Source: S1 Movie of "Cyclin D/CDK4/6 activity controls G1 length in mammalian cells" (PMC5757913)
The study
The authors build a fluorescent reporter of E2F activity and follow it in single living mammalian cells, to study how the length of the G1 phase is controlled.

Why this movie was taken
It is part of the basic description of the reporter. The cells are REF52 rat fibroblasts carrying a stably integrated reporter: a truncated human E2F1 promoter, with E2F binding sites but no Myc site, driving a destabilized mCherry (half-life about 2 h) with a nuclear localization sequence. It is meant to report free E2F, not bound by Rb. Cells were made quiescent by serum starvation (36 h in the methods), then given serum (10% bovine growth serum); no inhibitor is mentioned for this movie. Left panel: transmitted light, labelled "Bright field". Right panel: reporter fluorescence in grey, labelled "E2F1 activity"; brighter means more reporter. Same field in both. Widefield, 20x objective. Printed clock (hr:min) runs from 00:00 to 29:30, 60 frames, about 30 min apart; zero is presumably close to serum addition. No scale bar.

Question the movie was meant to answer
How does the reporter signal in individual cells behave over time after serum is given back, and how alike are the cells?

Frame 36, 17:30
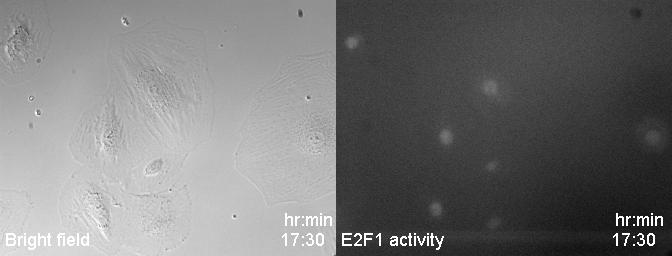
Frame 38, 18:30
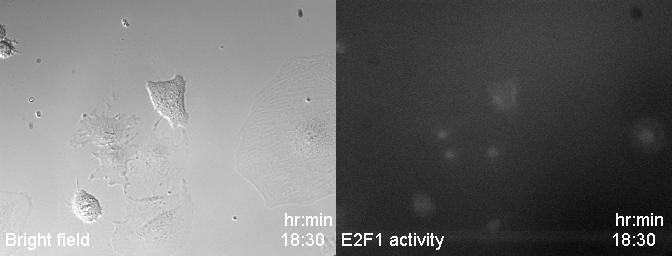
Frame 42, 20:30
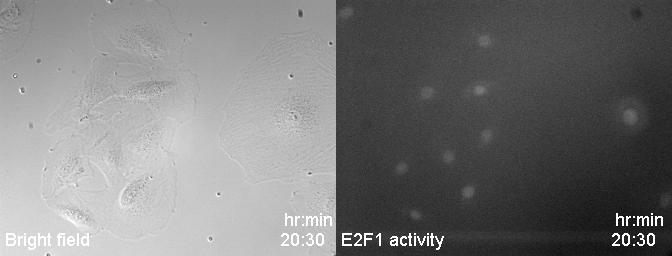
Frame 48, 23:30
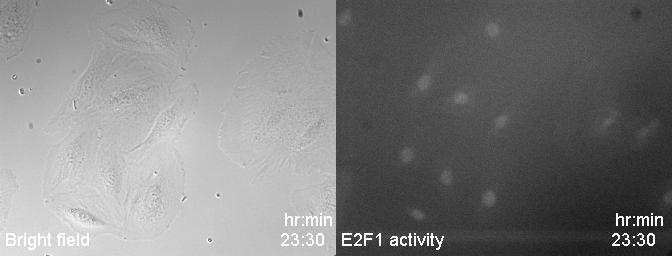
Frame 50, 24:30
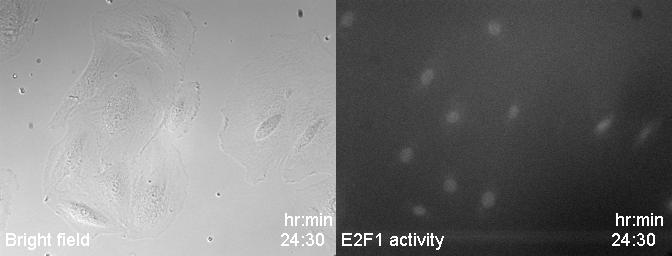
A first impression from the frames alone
Sisters from the first cell to divide take opposite paths: one probably re-enters mitosis, the other becomes the dimmest nucleus. Seen: followed back through the sheets, the dim inner-edge daughter appears to be the upper daughter of the corner cell, so it is the sister of the cell that rounds at 29:30. My notes did not link them. At 17:30 the upper daughter is a small compact body while the lower one is already spread. The lower daughter brightens by 20:30 and later has a large filled nucleus. The upper one becomes a compact ruffling cell, then a flat, dim one, and does not round. Known: sister cells can differ after mitosis in CDK2 activity, p21 or inherited mitogen signals. Inference: the fork may be set at or soon after division, possibly by unequal size or respreading, with E2F level diverging afterwards. Identity is least certain at 18:30-19:00, when the topmost cell's daughters arrive next to the upper daughter.

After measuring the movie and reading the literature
Two sister cells diverge within hours of division
In one of four measurable sister pairs, two rat fibroblast daughters with similar reporter signal one to two hours after division became 1.5-fold different by four hours; the brighter one rounded up, apparently to divide again, in the last frame, so the fate of the dimmer sister is unknown.

Whether these sisters took opposite paths cannot be decided here. The movie ends in the very frame in which the lower one rounds, the upper one could have followed an hour later, and there is no S-phase, p21 or CDK2 marker. What can be decided is that in this one pair, of four that could be measured, the reporter diverges early and strongly.

The lineage is sound. The first cell of the cluster is in mitosis at 16:30 and its daughters are apart at 17:00. At 18:30-19:00 the whole field jumps; the upper daughter moves with it, and the topmost cell's daughters are two further nuclei well away. The dim inner-edge nucleus is therefore the sister of the cell that rounds at 29:30.

One to two hours after division the sisters carry similar total reporter (lower/upper 0.88-0.98 after removing the fixed bright band), although the very first frame reads 1.26-1.48. By 20:30 the ratio is about 1.55 and by 29:00 about 1.9. Aperture size and blank spots do not explain it. At four hours of age the log2 difference is 0.57 in this pair and 0.08-0.10 in the three others.

Some measurements narrow the story. The upper nucleus is the dimmest from 24:00 on, in 12 of 12 frames, but at matched age it is only about 5% below another daughter, and its area is ordinary. By ten hours the lower nucleus is close to a daughter of another pair. So the distinct feature is the early rise of the lower sister, more than an abnormal upper one.

The likeliest reading is a difference in how soon E2F activity returns after mitosis, with the lower daughter going on to a new cycle and the upper one late or paused. This is inference, resting on the reporter's link to S phase in REF52 cells. Unequal size is suggested by an off-centre plate and by the lower daughter's larger footprint, but the near-equal reporter soon afterwards speaks against a large difference. Cause is untested.

The source paper follows only one daughter after division, and none of the figures opened pairs sisters. Split sisters are already documented in 3T3 cells, and in 9 of 64 mitoses in a p21 study. This adds one example seen through an E2F reporter after starvation.

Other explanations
1) Tracking swap: <3%. 
2) Thickness, focus, illumination or the bottom band: about 5%. L thickens at 20:00-21:00, but total also rises and the ratio lasts to 29:00; L lies in the darker part of the field; a static-template background gives the same course. 
3) Unequal birth size or respreading as cause: about 0.2, untested. FOR: plate nearer the upper end of the mother in frame 34 (y about 188 in a body of 169-227), lower daughter keeps most of her footprint, and frame 35 ratio 1.26-1.48. AGAINST: ratio 0.88-0.98 in the next three frames, although a 2-h reporter is a weak volume gauge; plate read in one frame of a not fully rounded cell. 
4) L is an early riser and U is ordinary: largely compatible with the data (about 0.5) and not exclusive of the best reading; U leaves the group median only late, when M and B nuclei brighten. 
5) Reporter silencing or expression noise in U: about 0.1, not excluded.

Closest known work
Nearest: PMC8703172 (opened in passages): in NIH 3T3 and prostate cancer cells one daughter of a mitosis stays in G0 while the other enters G1, then S/G2 and mitosis; seen in 20-40% of 3T3 cells entering G0. Same: split sisters in fibroblasts. Differs: p27/Cdt1 sensors in cycling cells. PMC5364389 (opened in passages): 9 of 64 mitoses (14%) gave one arrested and one cycling sister; p21 is strongly sister-correlated. Differs: p21 read-out. PMC11236703 (opened, no sister passage). PMC5567331 and PMC10359942 (abstracts only): division history or mother's p21 shapes later fate. What is left as new: one example with an E2F reporter, in REF52, in the first division after starvation.

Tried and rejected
Tracking swap (rejected). First tracker lost neighbours and crashed at the picture edge, replaced by global assignment. Volume split from the mitotic outline: halo included and split lines below the plate, so not used. 'Upper nucleus stays unusually small' and 'the pair is equal at birth in every frame' withdrawn after checking. R1/R2 and the S2 pair not usable. The later fate of U cannot be tested.

